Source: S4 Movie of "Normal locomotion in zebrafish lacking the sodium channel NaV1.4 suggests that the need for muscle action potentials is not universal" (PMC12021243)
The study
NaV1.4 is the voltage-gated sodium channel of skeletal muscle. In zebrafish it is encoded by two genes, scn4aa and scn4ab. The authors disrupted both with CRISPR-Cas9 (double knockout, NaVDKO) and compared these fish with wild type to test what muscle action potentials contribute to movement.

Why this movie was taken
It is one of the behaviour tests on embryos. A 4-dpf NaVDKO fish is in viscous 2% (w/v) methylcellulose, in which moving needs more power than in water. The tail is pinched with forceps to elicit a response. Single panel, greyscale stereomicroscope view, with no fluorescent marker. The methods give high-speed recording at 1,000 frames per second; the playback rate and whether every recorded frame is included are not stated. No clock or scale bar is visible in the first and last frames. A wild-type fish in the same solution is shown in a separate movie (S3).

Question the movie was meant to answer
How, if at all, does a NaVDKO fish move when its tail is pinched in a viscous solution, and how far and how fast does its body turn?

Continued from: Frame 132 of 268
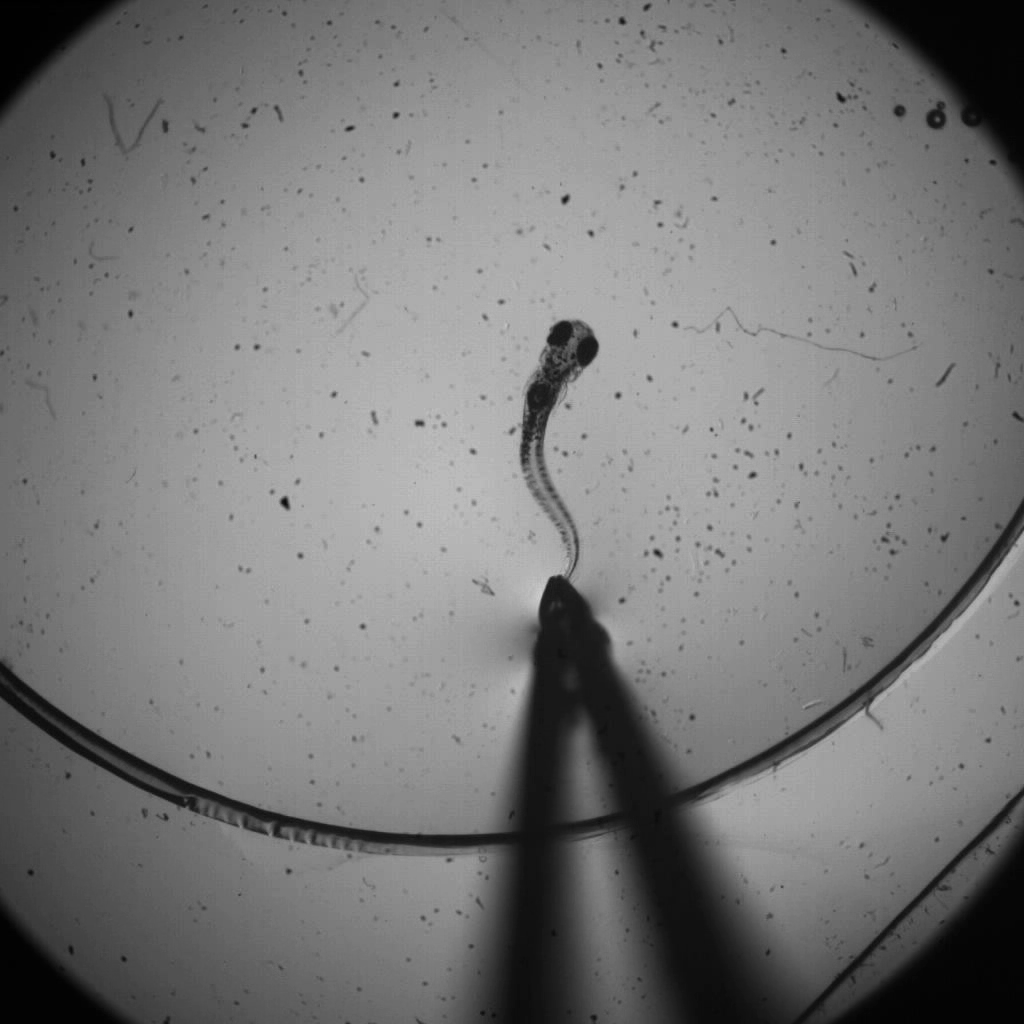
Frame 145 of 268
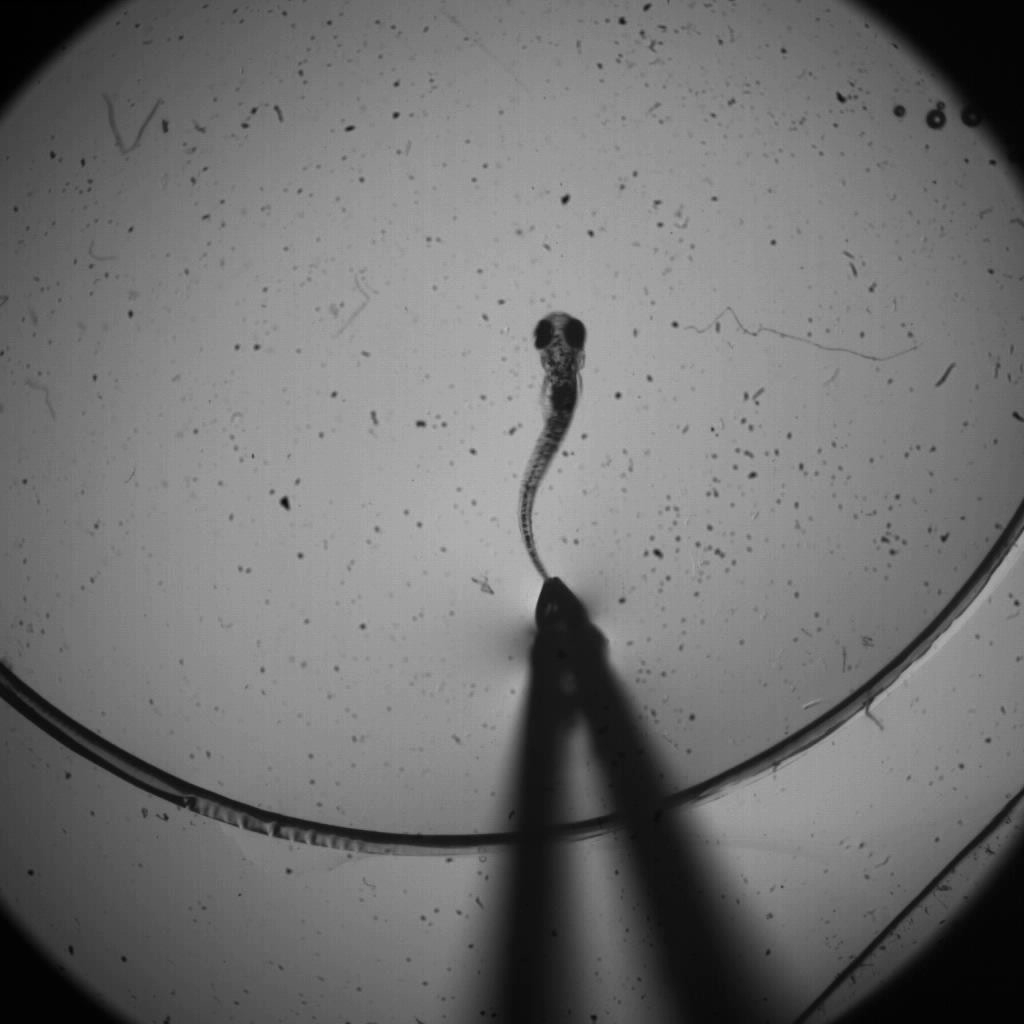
The NaVDKO fish holds its turn, then reverses again, so its trunk muscle is still switching sides, after a long pause. The head stays about 32–35° from the resting axis from frame 132 to about 141, then swings back to the axis by frame 145, at roughly 8° per frame. That speed matches recent turns, so the bout is slowing through the wait between turns rather than the turns themselves.

The body is not idle during the pause: the mid-trunk bend travels toward the held tail until most of the trunk forms one curve, probably as posterior myomeres shorten on the side already active. The opposite bend then appears behind the swim bladder by frame 145, presumably as anterior myomeres switch sides.

This crossing comes about 20 frames after the last, which fits the recent cycle of about 37 frames or slightly longer. A longer wait with preserved speed favours waning spinal drive over failing contraction, but slow relaxation in fibres lacking NaV1.4 remains possible.

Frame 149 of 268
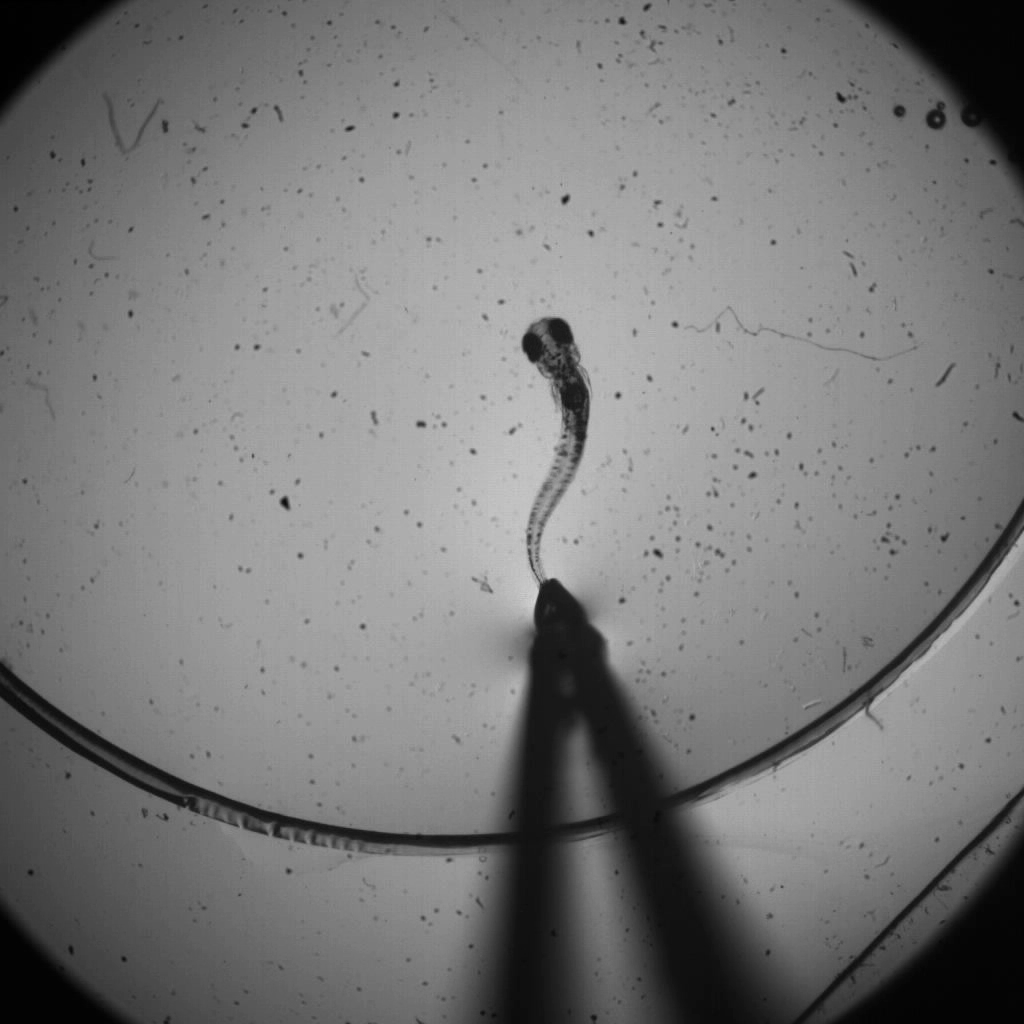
The NaVDKO fish carries the reversal through the resting axis and into a new bend on the opposite side. This turn is therefore driven by muscle and is not just the trunk relaxing back to straight. The head goes from nearly aligned at frame 145 to roughly 25–28° by frame 149, averaging about 6° per frame. That is a little below the roughly 8° of recent turns, but four frames are too few to call it a loss of contraction speed.

The new bend deepens around and just behind the swim bladder, while the opposite bend shifts toward the held tail, giving the trunk an S-shape. Anterior myomeres on the new inner side are probably shortening while posterior ones on the other side finish their contraction. Synaptic drive without NaV1.4 thus still seems able to bend the body against drag this late in the bout. The head is still turning and already nears the 30–35° last reached on this side, so the final size remains open.

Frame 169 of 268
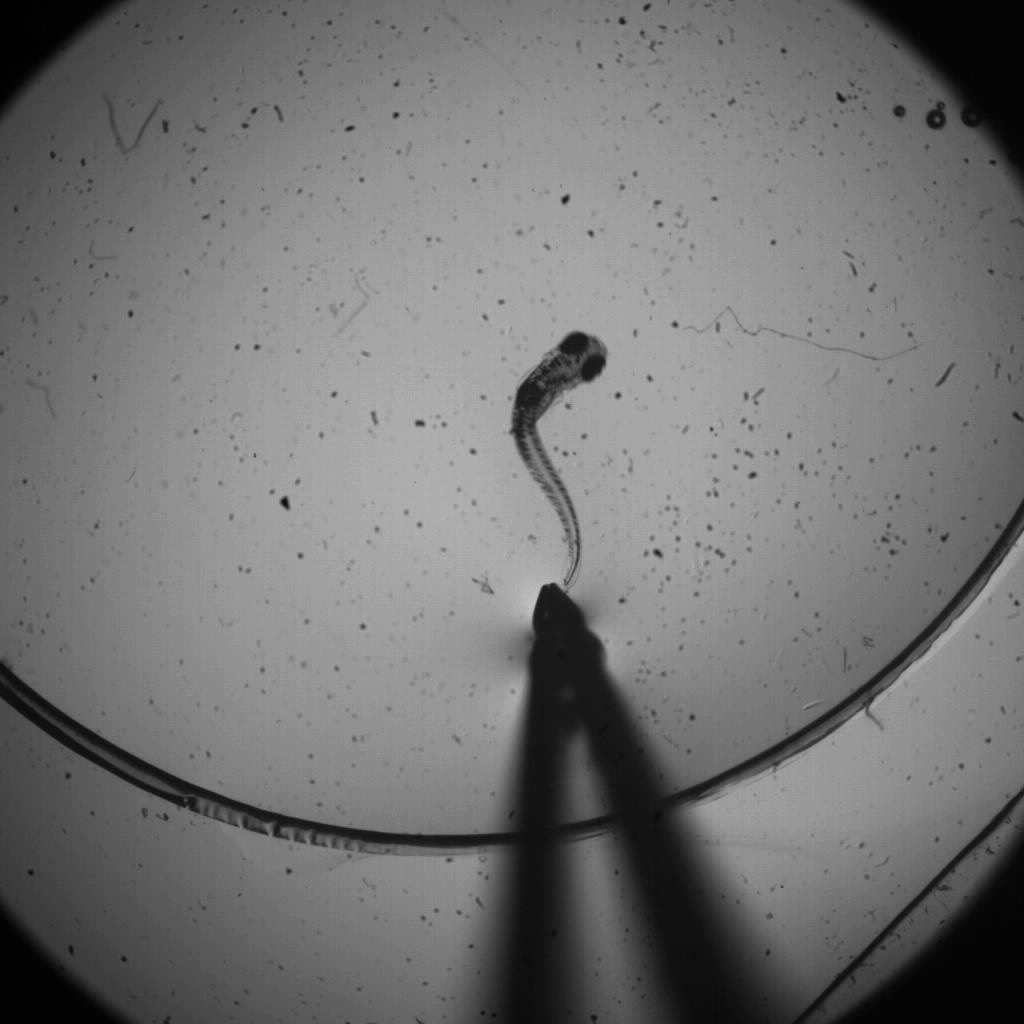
The NaVDKO fish ends a pause with a strong turn, so its muscle can still produce large, fast bends late in the response. The head stalls at about 28–33° from the resting axis, begins to return after about frame 157, crosses the axis near frame 162–163, and reaches about 54° on the other side by frame 169. It turns at roughly 8–9° per frame, matching earlier turns and far exceeding the 30–33° last reached on this side.

The tail pulls free during this turn. Through the pause the jaws appear to hold little more than the tail fin; then the tail end slides across the closed tips and by about frames 167–169 the tip is visible beside them. Losing the anchor probably helps explain the larger turn, although stronger spinal drive could also recruit more muscle. My suggestion of steady winding down now looks too simple: amplitude has recovered, while the cycle is still about 38 frames. Both readings argue against progressive failure of contraction without NaV1.4.

During the pause, the existing bend still travels from swim bladder to posterior trunk, then the opposite bend forms sharply behind the swim bladder, presumably as anterior myomeres switch sides before posterior ones.

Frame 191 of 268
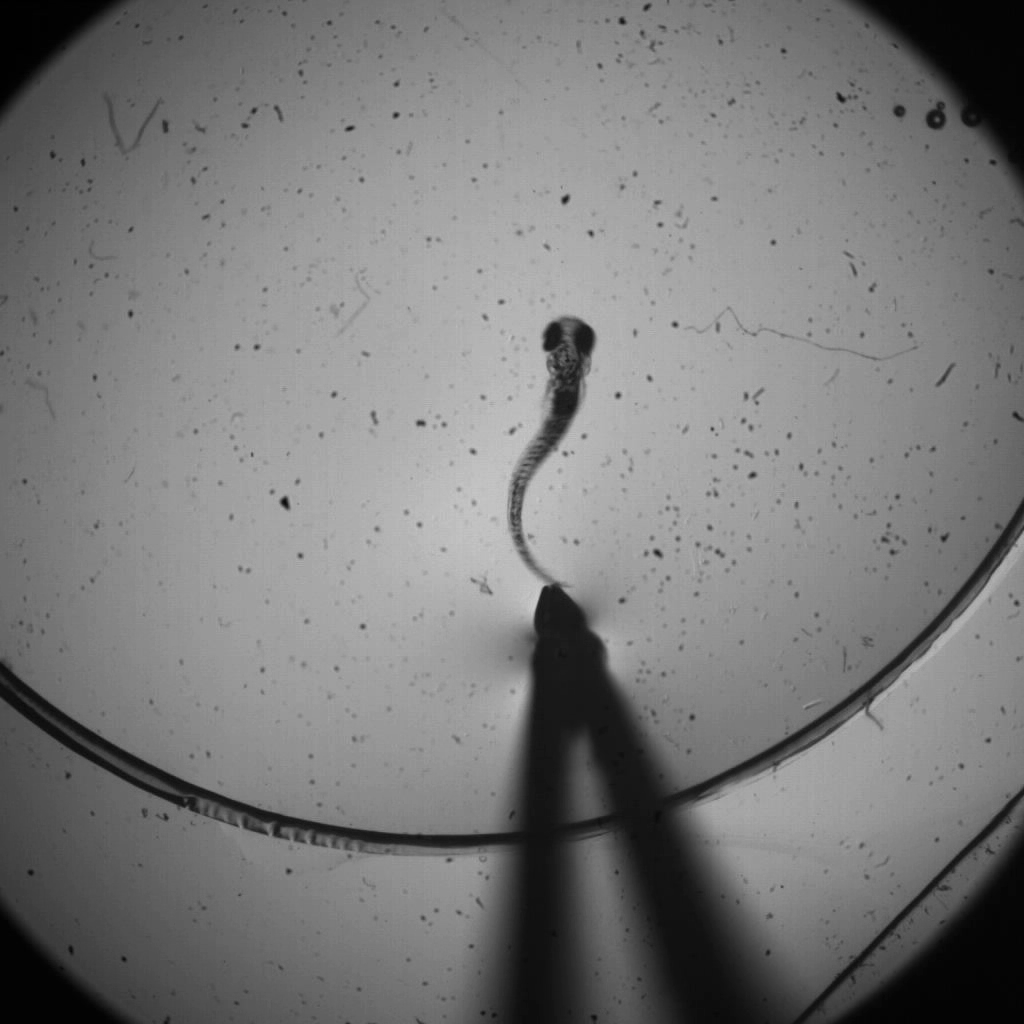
The NaVDKO fish makes its largest turn so far, then reverses quickly with its tail out of the forceps. Trunk muscle carries the head from 54° to about 70° from the resting axis by frame 173 and holds it at 70–75° until about frame 183. The head then swings almost to the axis by frame 191, reaching roughly 10–11° per frame, as fast as any earlier turn.

The tail lies clear of the forceps from about frame 171 to 189, so release probably explains much of the amplitude recovery. The bend now travels to the tail tip, making a C-shape before the anterior trunk switches sides, as expected if posterior myomeres contract late.

Same-direction crossings are now about 47 frames apart, so the rhythm is still slowing. The delay is again in the hold: larger bends and waning spinal drive could both contribute, while fast turning without NaV1.4 argues against failing contraction. The free fish has not yet clearly moved forward.

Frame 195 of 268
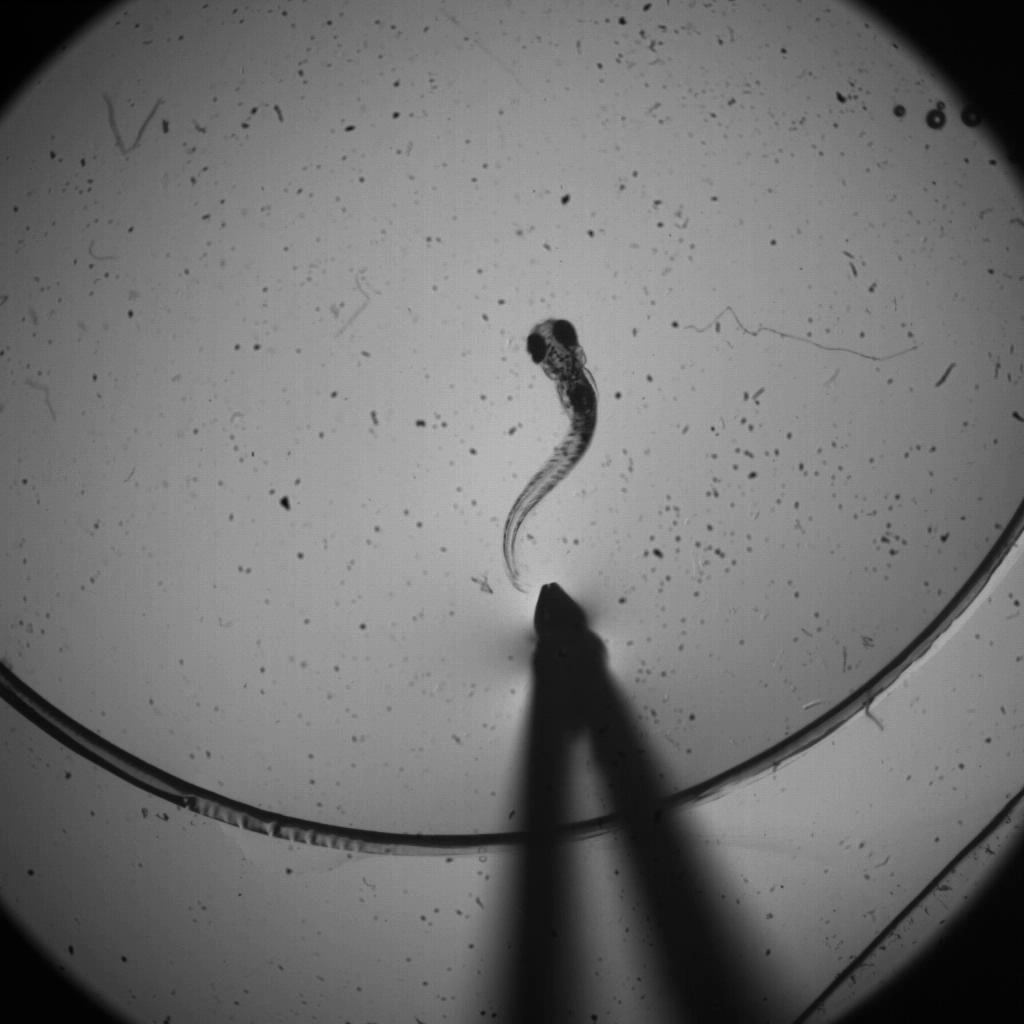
The NaVDKO fish carries this reversal through the resting axis with its tail free, so its trunk muscle now bends the body against viscous drag with only a brief brush against the forceps. The head goes from about 3–5° on the old side to roughly 30° on the other in four frames. At about 8° per frame, this is close to the turns made while held, and it already equals the 28–33° last reached on this side.

Anterior myomeres on the new inner side are probably shortening, as the trunk curves sharply around the swim bladder. The opposite bend keeps moving toward the tail, and the tail tip sweeps across the forceps tips at frames 191–193 and separates from them, which confirms release. Posterior myomeres may still be finishing their contraction, although a thin tail is also moved passively by the body and fluid.

The head shows no clear forward progress yet. This wave could be generating thrust, but four frames are too few to judge, and the turn is unfinished.

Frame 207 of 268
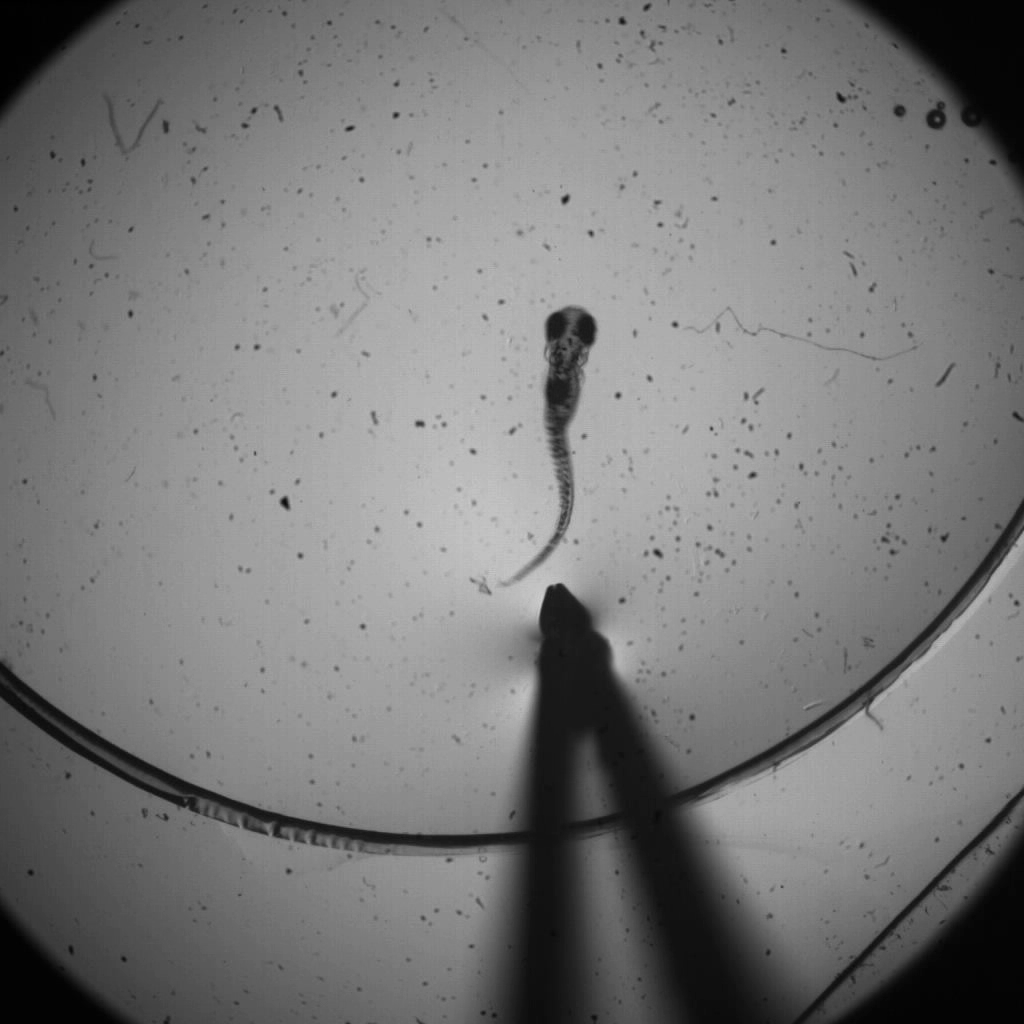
The NaVDKO fish completes its first fully free turn and starts the next, so alternation continues without the forceps holding the tail. The head peaks at only about 35° around frames 197–199, little more than the 28–33° last reached on this side while held, and reverses with little pause. It crosses the resting axis near frame 206, turning at about 8–9° per frame, and reaches roughly 10° on the other side.

The bend at the swim bladder travels to the posterior trunk, while the old opposite bend runs off the tail tip by about frame 203. A slight new bend appears behind the swim bladder by frame 207. Myomeres are probably still activating head to tail, relaxing quickly enough for the next contraction.

Release alone does not guarantee a large bend, so my explanation of the 70° turn was incomplete; uneven spinal drive between sides could contribute. This half-cycle took about 15 frames against 29 before, arguing against steadily slowing relaxation without NaV1.4. The snout edges forward slightly, but straightening could explain that; sustained thrust is not yet shown.

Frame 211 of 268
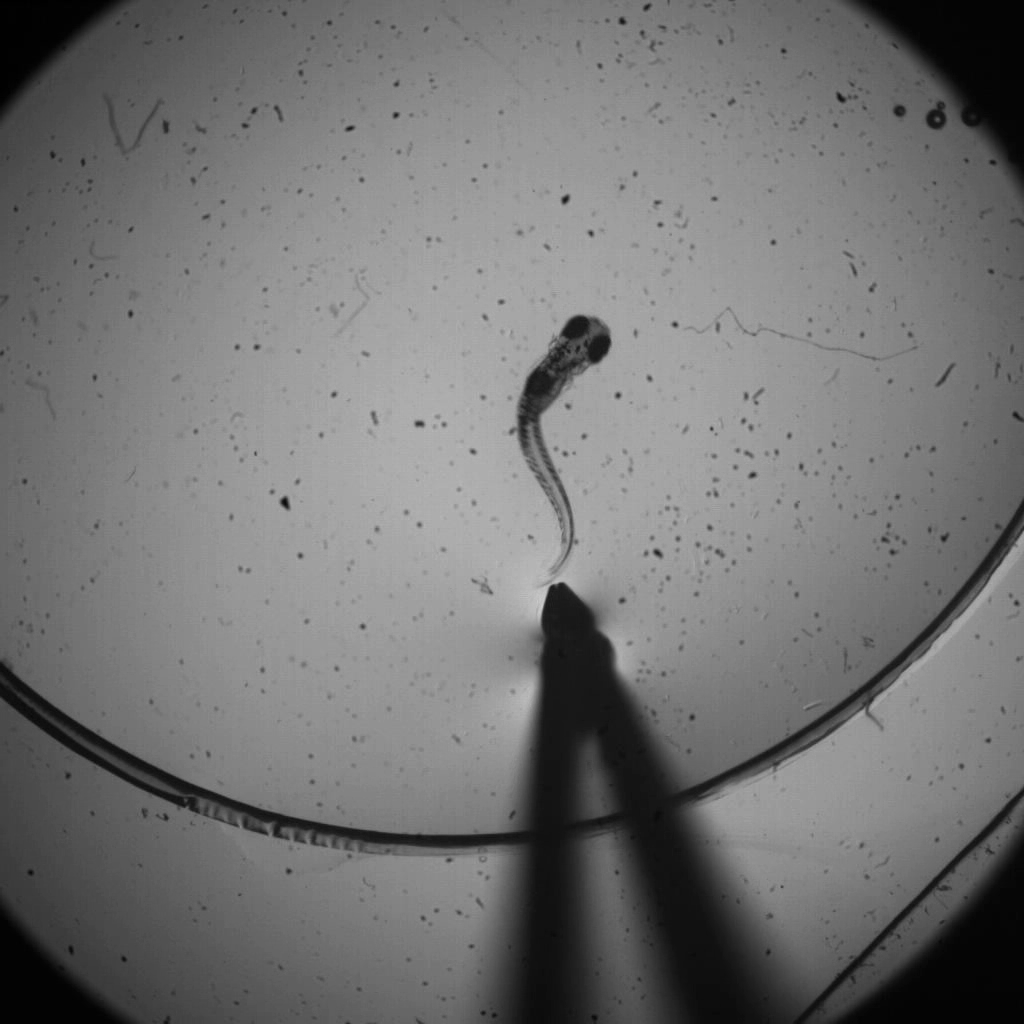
The NaVDKO fish turns the slight bend of frame 207 into a strong one, with trunk muscle swinging the head from roughly 10° to about 45° from the resting axis in four frames. It averages about 9° per frame, starting at 10–12° and easing to about 6° as the bend deepens. Without NaV1.4, the muscle still bends the body as quickly as in earlier turns this late in the response.

The bend deepens just behind the swim bladder while the opposite bend shifts toward the tail. Anterior myomeres on the new inner side are probably shortening as posterior ones on the other side finish contracting.

This turn already exceeds the 35° last reached on the opposite side and follows the 70–75° turn on this side, supporting my guess of uneven left–right drive. Methylcellulose drag and the fish's posture could also contribute.

The swim bladder region moves mainly sideways, opposite to the head, and the snout makes no forward gain, so thrust remains unproven. The tail tip passes close in front of the forceps and may touch them, so contact could affect the next bend.

